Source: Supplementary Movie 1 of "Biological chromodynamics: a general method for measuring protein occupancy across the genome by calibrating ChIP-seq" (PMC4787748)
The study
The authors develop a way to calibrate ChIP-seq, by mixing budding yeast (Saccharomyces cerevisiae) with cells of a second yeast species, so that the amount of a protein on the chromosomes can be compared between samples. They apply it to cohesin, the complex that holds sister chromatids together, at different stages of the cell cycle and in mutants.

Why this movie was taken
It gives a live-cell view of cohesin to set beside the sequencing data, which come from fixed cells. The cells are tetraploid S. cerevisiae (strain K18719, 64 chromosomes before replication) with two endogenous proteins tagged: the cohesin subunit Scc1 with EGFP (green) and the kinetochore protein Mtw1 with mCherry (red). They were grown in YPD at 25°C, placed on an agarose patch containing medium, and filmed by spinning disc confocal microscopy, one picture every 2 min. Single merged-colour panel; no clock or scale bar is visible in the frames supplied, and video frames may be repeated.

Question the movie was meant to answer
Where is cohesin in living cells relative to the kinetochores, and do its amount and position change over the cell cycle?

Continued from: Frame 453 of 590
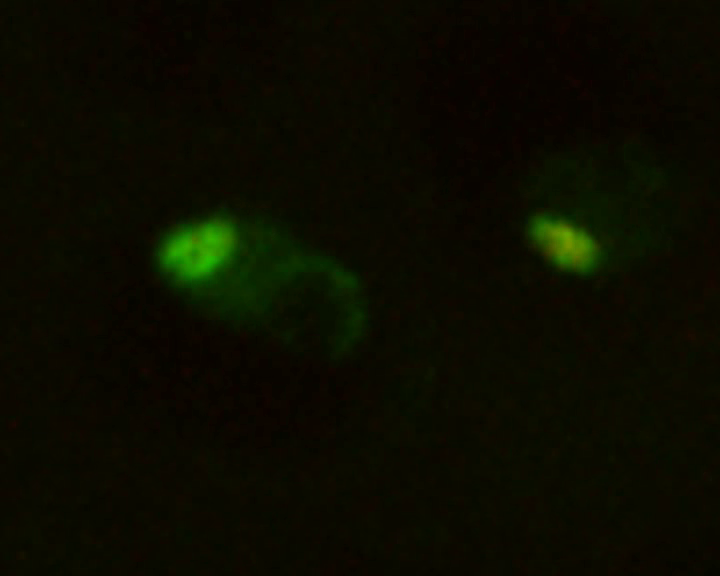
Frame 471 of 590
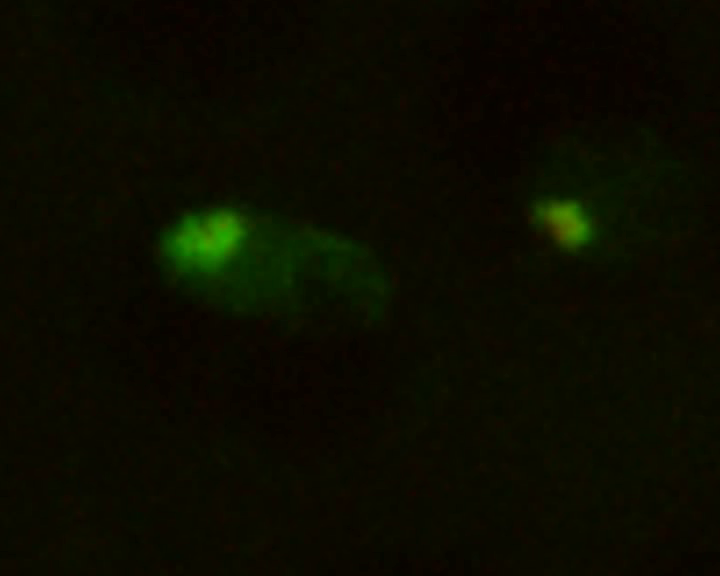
Both cells still hold their cohesin-coated centromeres in one group, and neither shows anaphase. Only one new picture (about 2 min) seems to fall here. Scc1 dims somewhat around the kinetochores in both cells at the same step, and the upper nucleus fades too, so a shared focus change explains this better than separase cleaving Scc1. Cleavage should also be followed by Mtw1 separating, which does not happen.

The upper cell's bar shortens into a compact, notched cluster, probably because the rosette or a very short spindle has tilted. Mtw1 now lies toward the outer side, with Scc1 stronger on its other flanks. That is compatible with pericentromeric chromatin trailing inward from kinetochores near one pole region, though the view has changed too often to settle this.

In the lower cell, Mtw1 specks remain embedded in a mottled Scc1 mass, so the shell-like arrangement persists. Its nucleus turns slightly, and the Scc1-edged loop, still opposite the kinetochores, becomes fainter and less sharply defined, as it has before with changes in view.

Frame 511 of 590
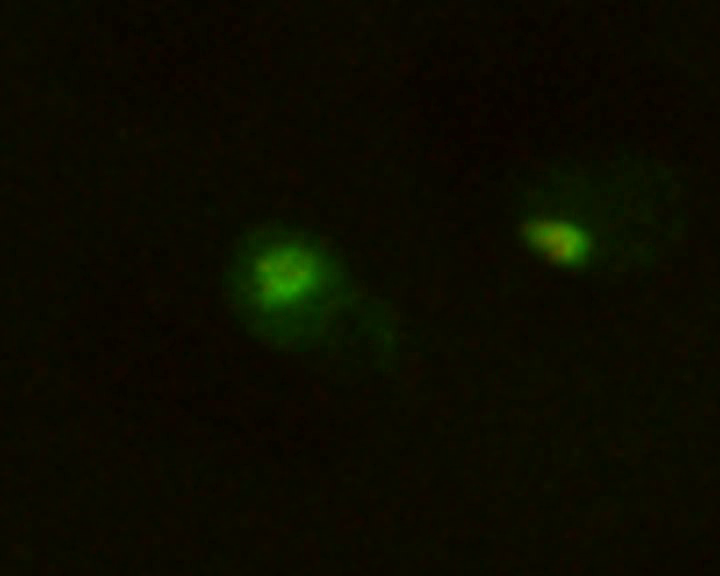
The lower cell's spindle pole body has probably lost or reversed its pull. In the first of about five new pictures (roughly 10 min), the kinetochores draw back from the tip of the stretched nucleus, which then looks rounder with them nearer its middle, partly because it has turned toward the viewer. The earlier swing therefore gives little support for lasting orientation to a bud neck.

Scc1 stays concentrated around its centromeres, although the nuclear total falls by about a fifth. Mtw1 fades over the same pictures, so bleaching or focus explains this better than cleavage. Mtw1 first forms a streak through the Scc1 mass, then a patchy core, as expected if pericentromeric chromatin forms a sleeve around the kinetochores or a very short spindle that tilts toward end-on. The cluster stays broader than in G1, but no two lasting Mtw1 groups appear, so there is still no sign of anaphase.

The Scc1 loop vanishes, returns as a thin curved arm beyond the main nucleus, then fades; focus explains the fading better than cohesin loss. In other work, rDNA loops in cells held in mitosis often bend around a vacuole (PMC9375157), so rDNA and a nuclear edge shaped by the vacuole are not exclusive.

The upper cell still shows stronger Mtw1 relative to Scc1, with its cluster lengthening into an unsplit wedge, so it may remain behind.

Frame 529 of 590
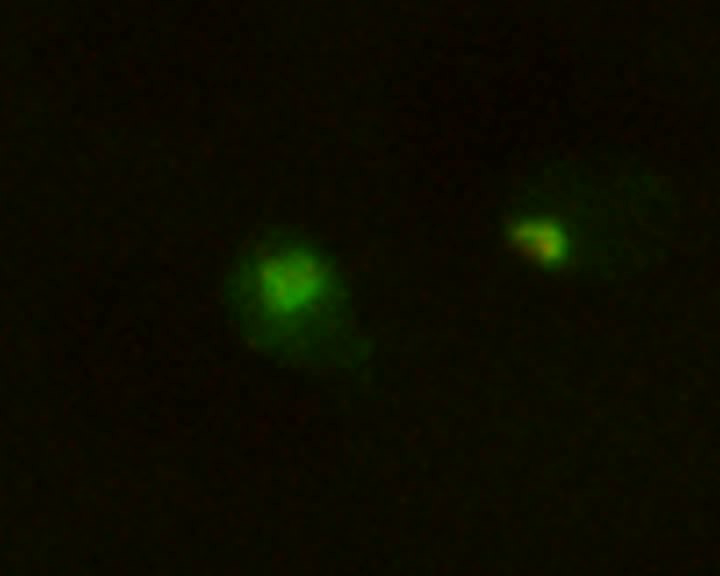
Both cells still hold their cohesin-coated centromeres in one group, so anaphase has not begun. Only one new picture (about 2 min) seems to fall here, and this single step looks more like turning than cell-cycle progress.

The upper cell's wedge of kinetochores bends into a hook at the nuclear edge. Mtw1 lies along its hollow outer side, while Scc1 is strongest on the flanks facing the nuclear interior. This again fits pericentromeric chromatin trailing inward from kinetochores held near one pole region, although a tilted short spindle could also give a bent outline.

In the lower cell, the dimmer Mtw1 core inside the Scc1 mass gives way to a more solid, lobed patch with Mtw1 toward one side. Scc1 stays high, so the cluster has probably tilted rather than lost or gained cohesin. The faint Scc1 arm is now shorter and closer to the nucleus, either because the nucleolar chromatin or nuclear edge has drawn in or because part has left focus.

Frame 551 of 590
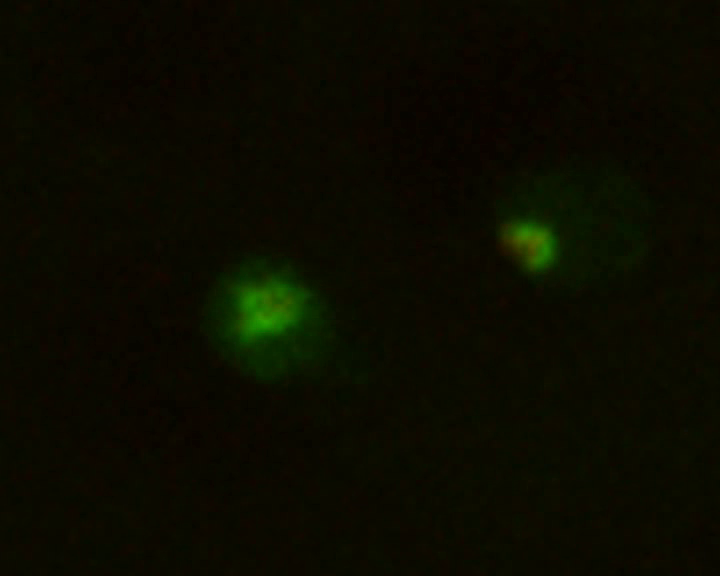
Both cells still hold their cohesin-coated centromeres together, and neither has entered anaphase after about three new pictures (roughly 6 min). In the lower cell, the solid Scc1 patch opens again into a lobed shell with Mtw1 specks inside. The return of this arrangement after tilting suggests that pericentromeric chromatin does surround the kinetochores. The nucleus looks rounder and the Scc1 arm nearly disappears, probably by turning or leaving focus.

The upper cell's hook fills in to a compact cluster. Mtw1 ends outermost at the nuclear tip, with Scc1 cupping its inward side, as expected if pericentromeric loops extend inward from kinetochores attached to a nearby pole.

The lower cell has now kept its centromeric cohesin for a little over an hour without two lasting Mtw1 groups. Its Scc1 has slipped to roughly two thirds of its peak, but Mtw1 has faded by a similar share, so bleaching or focus explains this better than cleavage, and a small true loss cannot be excluded. Anaphase may simply not be due, or imaging stress may be slowing the cycle; a spindle viewed end-on could also hide separation.

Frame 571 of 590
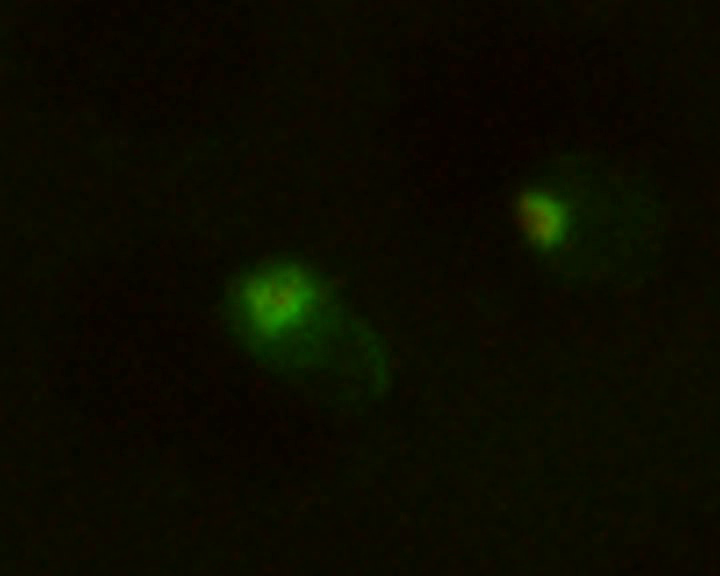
The lower cell's Scc1-lined extension swings back into view, so its near disappearance was probably turning or focus, not the drawing-in of nucleolar chromatin or nuclear edge I suggested earlier. Within one new picture it returns as a thin hook opposite the kinetochores. In the next it is a broader arc joined to the nucleus, with faint Scc1 partly filling the space between. This fits an rDNA loop or chromatin at the margin of a Scc1-poor nucleolus, though a nuclear edge bent around a vacuole remains possible.

Both cells still keep their cohesin-coated centromeres together, with no anaphase after about two new pictures (roughly 4 min). In the lower cell, the Scc1 mass looks solid, with Mtw1 to one side, then reopens into a shell around a small Mtw1 core. In the upper cell, the cluster broadens with several Mtw1 specks, then becomes a half-moon with Mtw1 outermost and Scc1 capping its inward side. That arrangement keeps returning, which strengthens the case for pericentromeric chromatin trailing inward from kinetochores near one pole region.

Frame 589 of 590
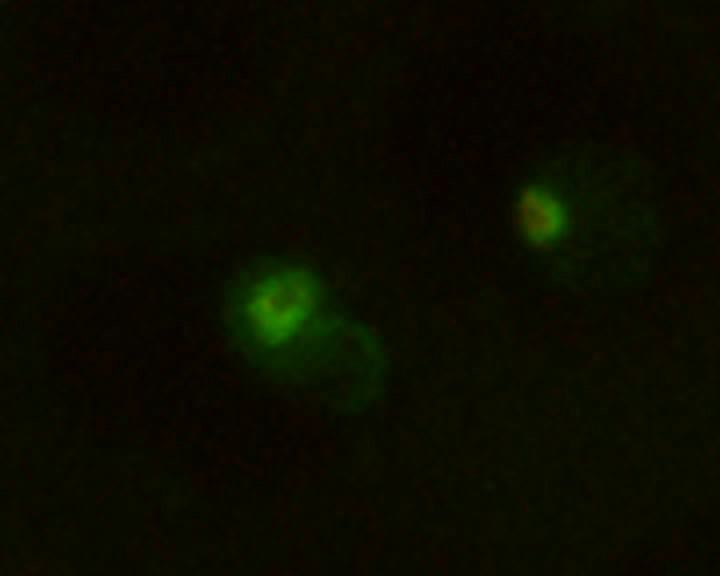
The lower cell's pericentromeric cohesin now looks most like a hollow sleeve seen nearly end-on. In what seems to be one new picture (about 2 min), its Scc1 mass turns from a lobed patch into an almost closed ring around a dim centre with weak Mtw1. In other work, cohesin forms a barrel around the metaphase spindle. This ring could be that barrel, or chromatin around an unsplit rosette, because an end-on view would hide two kinetochore groups.

The Scc1-lined loop also becomes more complete and joins the nucleus on both sides, still compatible with rDNA or a nuclear edge around a vacuole. In the upper cell, Scc1 curls around the ends of the Mtw1 cluster but still lies mainly on its inward side, so the one-pole reading holds, though a tilted short spindle is not excluded.

The movie ends with Scc1 still concentrated at the centromeres of both cells, several-fold above the rest of each nucleus but well below its peak. Mtw1 has faded too, so this decline cannot be read as cleavage. The movie shows cohesin building up beside kinetochores and remaining there, but not anaphase, in these two cells.

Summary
Cohesin's Scc1 subunit is cut at anaphase and made again in late G1, and the rings loaded then hold sister chromatids together. The movie holds 60 separate pictures, each repeated for about 10 video frames, so it covers about 118 min.

For roughly the first 44 min, both cells looked like G1. Scc1 was faint and mostly diffuse, and the kinetochores stayed in one cluster that swung with the nucleus, probably pulled by cytoplasmic microtubules. At about 46 min (frame 222), the lower cell began to gather Scc1 strongly around its kinetochores. The upper cell followed only about 2 to 6 min later (frames 232–263). From about 56 min, Scc1 also rose through the rest of the lower nucleus; the upper nucleus changed little. Centromeric Scc1 in the lower cell grew to roughly eight times its early level, peaked at about 75–85 min, then fell to about half that by the end while still standing out from the nucleus. Mtw1 faded over the same period, so bleaching or focus can explain much of the fall. The lower Mtw1 cluster broadened late on, but the kinetochores never parted into two lasting groups. This fits passage from G1 into S phase or early mitosis, but neither replication nor the spindle was labelled, and anaphase was not seen.

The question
The movie answers the question partly. Before the rise, Scc1 is mostly diffuse: it has no focus at the upper kinetochores, and at most a weak excess (up to about 1.7-fold) at the lower ones. Afterwards it is densest around the kinetochores, overlapping and surrounding them (frames 241, 333, 471 and 589), with a weaker pool in the rest of the nucleus. Both amount and position therefore change. The gain is unlikely to be a focus or bleed-through effect, because Mtw1 does not brighten with it, two cells show it, and a third cell cut by the edge of the field still shows kinetochores without a strong Scc1 focus at about 68–88 min. The cell-cycle stages are inferred, and the fall in cohesin at anaphase is missing. With two cells, shifting focus and bleaching, the size of the change remains approximate. The diffuse signal also cannot separate chromosome-bound from free Scc1.

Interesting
Centromeres gained Scc1 about 10 min before the lower nucleus as a whole brightened (frames 222–272). Centromeres may be the preferred first loading sites; in other work, kinetochores recruit the Scc2/4 loader once Scc1 is made, and cohesin loaded there spreads outward (PMC3627958). I am fairly confident of the order in the lower cell, less so of the cause. Quantifying many cells, with and without kinetochore recruitment of Scc2/4, would test it.

The lower cell carries a Scc1-lined loop opposite its kinetochores that turns with the nucleus (frames 301, 471 and 589). It could be cohesin on rDNA or the nuclear edge, and the two need not be alternatives to a vacuole: in cells held in mitosis, rDNA loops often bend around one (PMC9375157). When the loop first appears, its centre is about as bright as cytoplasm, not dark like the large vacuole, which favours nucleolus. I am confident the structure is real, but not of its identity. Labelling rDNA (Net1), the nuclear envelope and the vacuole would decide.

Scc1 repeatedly forms a shell or ring around a Mtw1 core (frames 453, 551 and 589). This could be pericentromeric chromatin around an unsplit rosette, or an end-on view of a metaphase cohesin barrel. I am moderately confident of the shell. Spindle-pole labelling with z-stacks would distinguish them.

